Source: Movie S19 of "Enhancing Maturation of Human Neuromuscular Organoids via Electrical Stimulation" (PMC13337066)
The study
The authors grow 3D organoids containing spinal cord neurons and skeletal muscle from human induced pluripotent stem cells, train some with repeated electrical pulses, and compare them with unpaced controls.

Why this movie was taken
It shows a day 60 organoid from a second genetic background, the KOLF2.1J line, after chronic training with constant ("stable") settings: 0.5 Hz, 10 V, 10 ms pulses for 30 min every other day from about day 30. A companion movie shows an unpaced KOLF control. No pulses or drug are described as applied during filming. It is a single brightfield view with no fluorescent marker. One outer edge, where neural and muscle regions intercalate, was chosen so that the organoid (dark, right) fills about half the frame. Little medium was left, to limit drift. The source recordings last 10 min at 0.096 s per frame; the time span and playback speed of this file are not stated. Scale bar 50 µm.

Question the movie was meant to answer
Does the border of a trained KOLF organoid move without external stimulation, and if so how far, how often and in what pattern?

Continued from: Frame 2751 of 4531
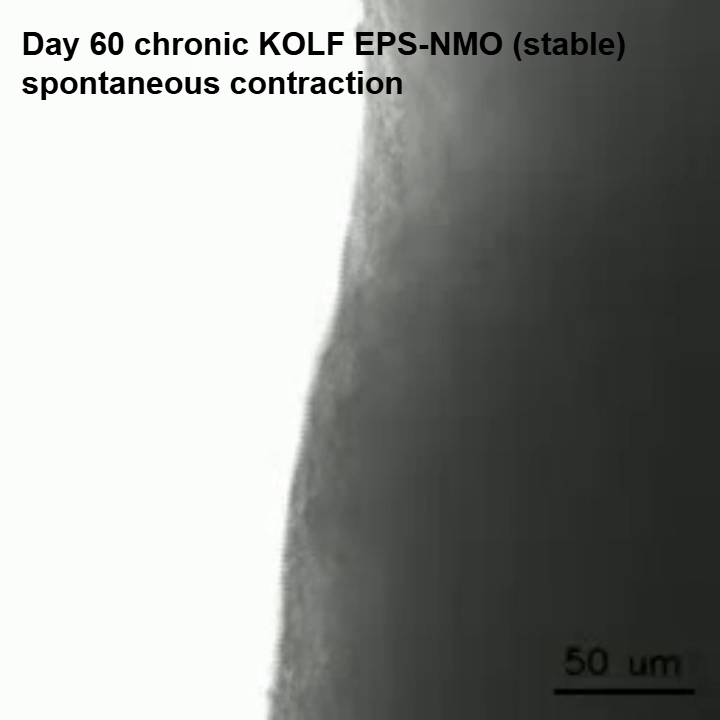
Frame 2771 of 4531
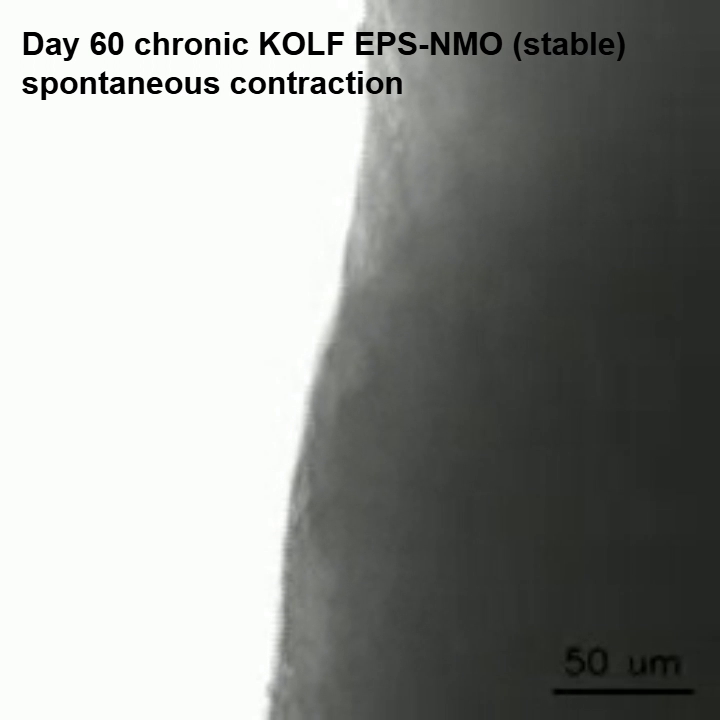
The organoid contracts strongly a sixth time, ending the long rest. Its muscle pulls the border inward within about 8 frames, by about 16 µm before the bend and about 23 µm at the bend and beyond it. Beforehand only a slip of under 1 µm is caught in the far stretch, so a large partial first stage, as in the fourth and fifth pulls, is not seen here. The bend and the stretch beyond it blur while the opposite stretch stays sharper, so tilt again inflates the apparent amplitude.

Release is just as brief: within the next 10 frames the border comes within about 1 µm of its resting line, as expected for calcium reuptake and cross-bridge detachment. The shoulder is softer and the rim darker with less cell texture, the familiar tilt left after a pull.

About 320 frames separate this from the fifth large contraction, with no comparable pull between. Similar size but uneven spacing suggests all-together recruitment, triggered irregularly, perhaps by motor neuron bursts, though synchronised muscle firing remains possible.

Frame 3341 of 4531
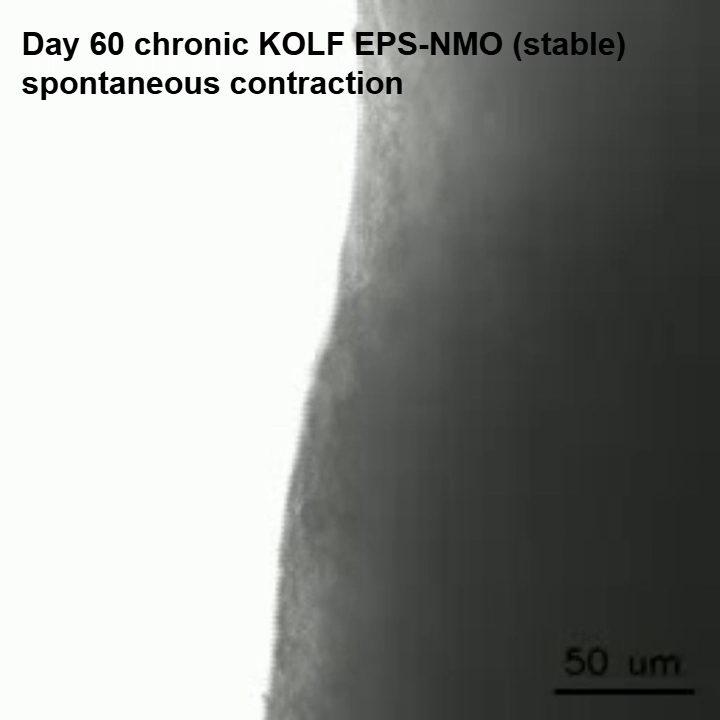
The organoid settles after its sixth large contraction, and its muscle is relaxed throughout. Most of the recovery comes within the first 40 frames, when the border moves the last micrometre outward and the rim lightens and regains cell-scale texture. The border then stays within about 1 µm of one line. The shoulder at the bend and the bump farther along end roughly 2 to 3 µm along the edge, without an obvious local dent. This again fits viscoelastic recoil of a slightly tilted tissue, and six large pulls have left no visible shortening or damage.

Followed at moments eight frames apart, the border makes no inward movement above about 0.6 µm in these 570 frames. The muscle is therefore genuinely quiet at this border, for longer than almost any gap between the earlier large pulls. A fixed cycle now looks unlikely, and irregular, episodic firing remains the best reading. Whether the neurons have stopped bursting or the fibres have stopped responding cannot be told from movement alone.

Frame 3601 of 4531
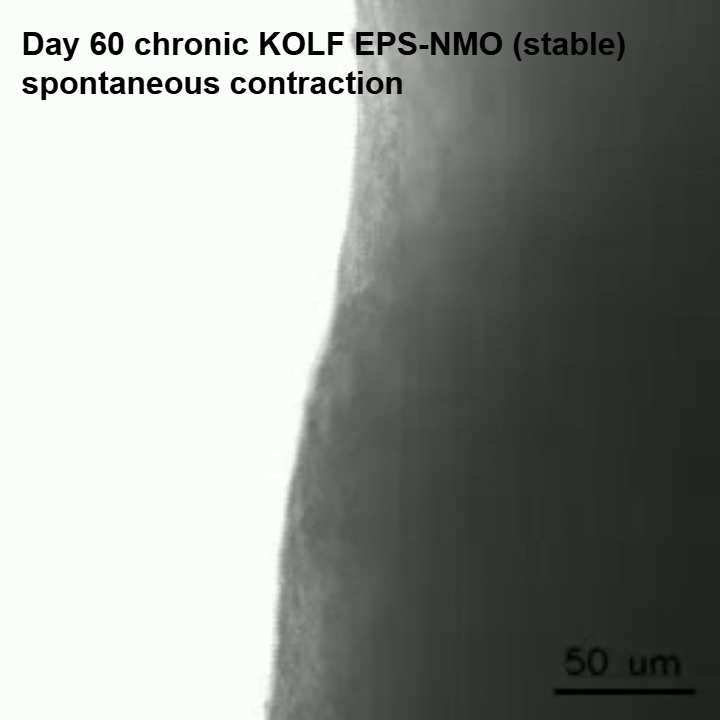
The organoid's muscle stays at rest through almost all of this interval, extending the quiet that followed the sixth large contraction to more than 800 frames. The border keeps within about 0.6 µm of its resting line at moments eight frames apart, far less than even the weaker pulls seen earlier. The one small flicker, roughly a quarter of the way through, is about 0.5 µm inward with a slip of 1 to 2 µm along the edge, gone eight frames later. It could be a twitch of very few fibres or a small rocking of the tissue. Slight changes in the sharpness of the shoulder and rim, without movement of the border, do not need a contraction to explain them.

At the last moment the surface slips about 1 to 2 µm along the edge and the stretch farther along from the bend moves inward by about 0.6 µm, while the opposite stretch stays still. Earlier pulls began with the same bias, so muscle may be starting to shorten, but so small a change proves nothing alone. What has held the tissue silent so long, whether neurons pausing between bursts or less excitable fibres, is not shown.

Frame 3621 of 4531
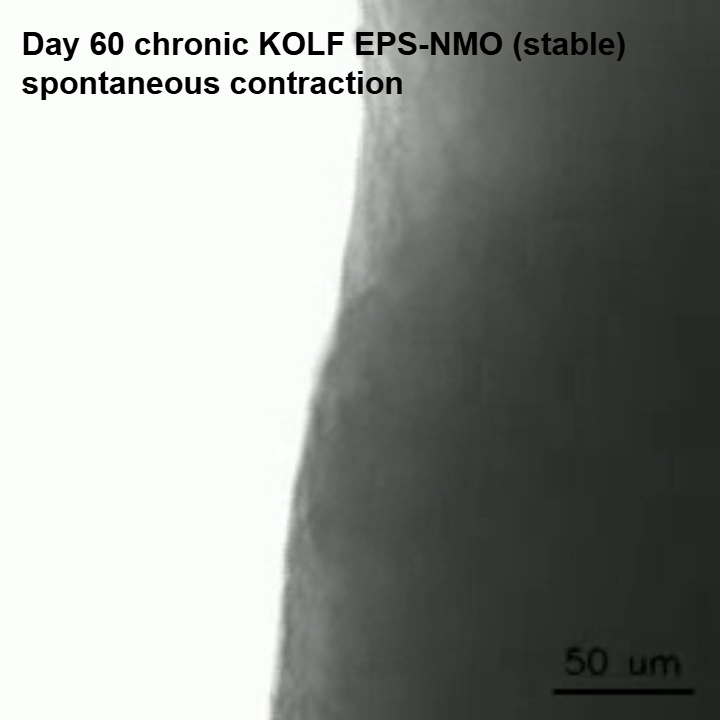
The organoid's muscle contracts again, the first clear pull since the sixth large event, about 850 frames earlier. The slight slip at the previous moment was probably its beginning. Within about 8 frames the border is roughly 5 to 8 µm inward, along its whole visible length and much less than in the large pulls. Most of this is released over the next 8 frames. Fast shortening and release fit a calcium-driven twitch. The rim stays fairly sharp, so the tissue tilts less than before, and the pull was probably weaker because fewer fibres were recruited, although its full peak may have fallen between the moments compared.

The border comes back to within about 1 to 3 µm of its resting line before settling, and the rim is darker with less cell texture, as after earlier pulls, so the tissue probably remains slightly tilted. A weak response after a long rest is not what simple fatigue would predict. It fits better with a smaller motor neuron burst, or with fibres elsewhere in the mass doing the pulling, but the movie cannot choose between these or show that neurons triggered it.

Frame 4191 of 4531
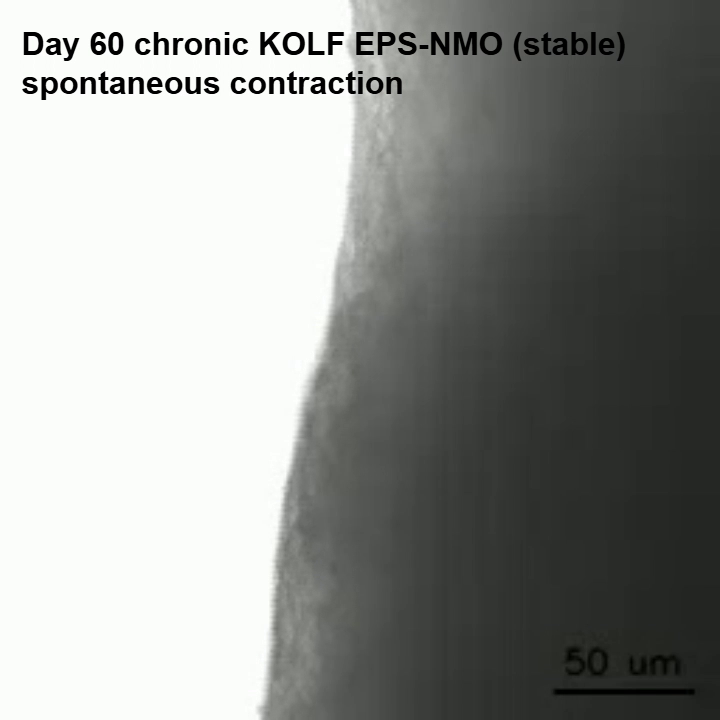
The organoid recovers from its latest contraction, and its muscle is then relaxed for the rest of the interval. Within about 40 frames most of the remaining displacement is gone and the rim has lightened and regained cell-scale texture. The border ends about 2 to 3 µm farther out and holds one line closely over most of the interval. The shoulder at the bend ends a few micrometres along the edge, without a lasting dent, again consistent with viscoelastic recoil of a tilted tissue rather than fibres holding local tension.

The recovery supports reading the weaker pull as a real, reversible contraction, and repeated activity has still left no visible shortening or damage. At moments eight frames apart, the bend and the stretch beyond it never move inward by more than about 0.5 µm after this settling, so the muscle makes no further pull at this border. That is another silence of more than 500 frames, which suits episodic firing and not a steady beat, but it does not show whether motor neurons drive the episodes.

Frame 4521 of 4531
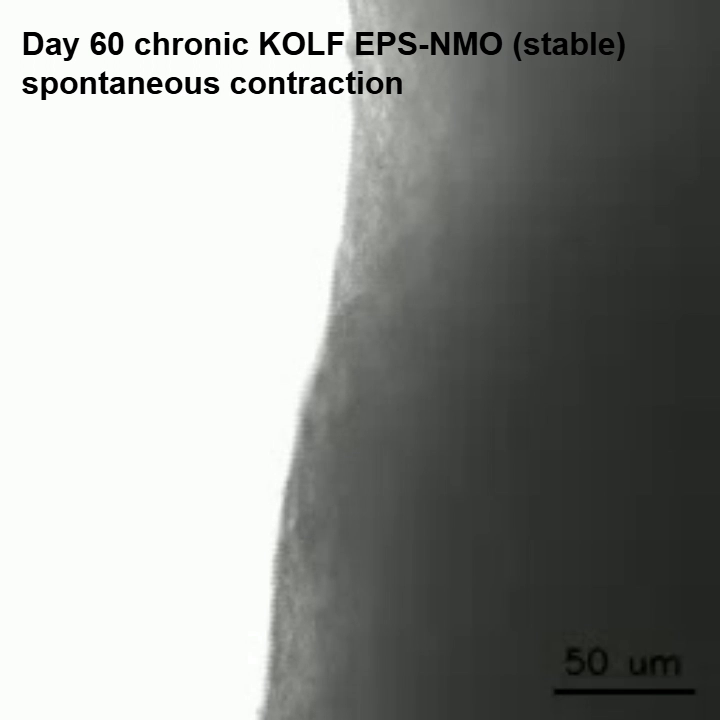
The organoid's muscle is at rest, and no new contraction occurs before the recording nears its end. The bend and the stretch beyond it hold their line to within about 0.5 µm at moments eight frames apart. Surface features near the bend shift about 2 µm along the edge, so residual drift or slight roll explains it well enough.

Across the movie, the trained tissue clearly moves without external pulses: six large pulls of roughly 16 to 28 µm, tilt included, and three weaker ones of about 2 to 6 µm. Most of each displacement was released within a few tens of frames or faster, the last few micrometres more slowly, leaving no visible lasting shortening. All the large pulls fell in a middle stretch of about 1,800 frames, with none in roughly the last 1,750, so activity faded instead of keeping pace. Similar large amplitudes suggest many fibres recruited together, in separate episodes rather than at the 0.5 Hz training rate. Motor neuron bursts are a plausible trigger: in related human sensorimotor organoids, blocking acetylcholine receptors with curare inhibits spontaneous contraction [PMC8346474]. The same test would be needed here.

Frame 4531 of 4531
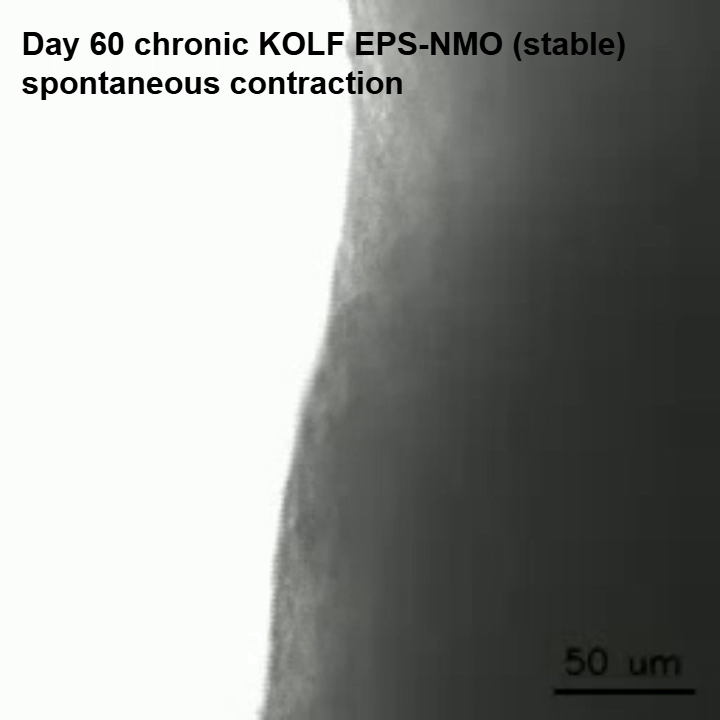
The organoid's muscle stays relaxed as the recording ends. The border and the bumps beside the bend hold their positions to within about 1 µm, and the rim keeps its light, textured look, with only slight softening near the bend that is too small to read as a contraction. These moments are only 5 frames apart, and earlier large pulls left a dark, tilted rim for tens of frames, so a hidden one here is unlikely.

This brief quiet fits fibres resting between episodes, with calcium held in the sarcoplasmic reticulum, but 10 frames are too few to test any rhythm. It closes a silence of about 900 frames since the last pull, so the movie ends with the muscle inactive at this border and without lasting shortening. Whether motor neurons trigger the episodes, and whether training changed them, cannot be settled from this organoid alone.

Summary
This organoid combines human spinal cord neurons and skeletal muscle, so motor neuron bursts could release acetylcholine, trigger calcium release in muscle fibres and shorten them, although immature fibres can also fire alone. No pulse was described during filming. Over frames 1–921 the organoid only crept outward and rolled slowly. Its muscle then very probably contracted in brief episodes: six large inward pulls, peaking near frames 937, 1313, 1545, 1809, 2441 and 2761, each about 16–28 µm at most points of the border (the fifth less on one side), and three weaker ones, near 1017 (about 5–6 µm), 2145 (about 2 µm) and 3609 (about 5–8 µm). After the first, which relaxed over about 30 frames, each large pull rose and was mostly released within about 25 frames, roughly 2–3 s if the file runs at 0.096 s per frame or spans the full 10 min. The final micrometres recovered over tens of frames, probably by viscoelastic recoil. No pull above about 0.5 µm followed the last one at the bend or beyond it, and the border ended without lasting shortening. The resting border drifted outward by roughly 10–18 µm in all, mostly before frame 1300, which is not contraction; the unpaced control drifts farther, about 40 µm.

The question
Answered for this border. It moves without described stimulation, by about 16–28 µm in large pulls, though tilt and blur make amplitude approximate, and 2–8 µm in weaker ones. Followed every eight frames, it makes nine clear movements in 4531 frames, plus a few near 1–2 µm that are uncertain. Large pulls are 376, 232, 264, 632 and 320 frames apart, then absent for about 1,770 frames: episodic, irregular, fading, and far below the 0.5 Hz training rate if file frames are about 0.1 s. The companion control of the same length also contracts unprompted, but only four times, about every 1,000–1,200 frames, by about 2–6 µm. So this trained organoid pulls farther and more often, and the control more regularly. One organoid each, with different borders filmed, cannot establish a training effect. The movie also cannot show motor neuron drive, although curare and botulinum toxin inhibit spontaneous contraction in related human organoids [PMC8346474].

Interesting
First, most large pulls began unevenly. The border farther along from the bend moved first, from under 1 µm to about 9 µm, and the surface often slipped 2–5 µm along the edge (near frames 929, 1537, 1801, 2433 and 2753). One fibre group may activate before the rest, or obliquely lying fibres may turn the tissue as they shorten. Confidence is moderate for the bias and low for its cause; calcium imaging in muscle at full frame rate would test it.

Second, the large pulls had similar amplitudes despite uneven gaps, while the others were much smaller. This suggests near-complete recruitment by a synchronised trigger, either neural bursts or coupled myotubes, with occasional partial recruitment. Confidence is moderate to low; record motor neuron and muscle calcium together, then block acetylcholine receptors with curare or α-bungarotoxin.

Third, fast release was followed by slow recovery, with the rim darker for about 40 frames. Passive tissue, not active tension, probably sets this tail. Confidence is moderate, since video compression also softens fine texture after sudden movement; compare recoil after pressing the organoid with myosin inhibited, and check whether calcium is already back at baseline during the tail.

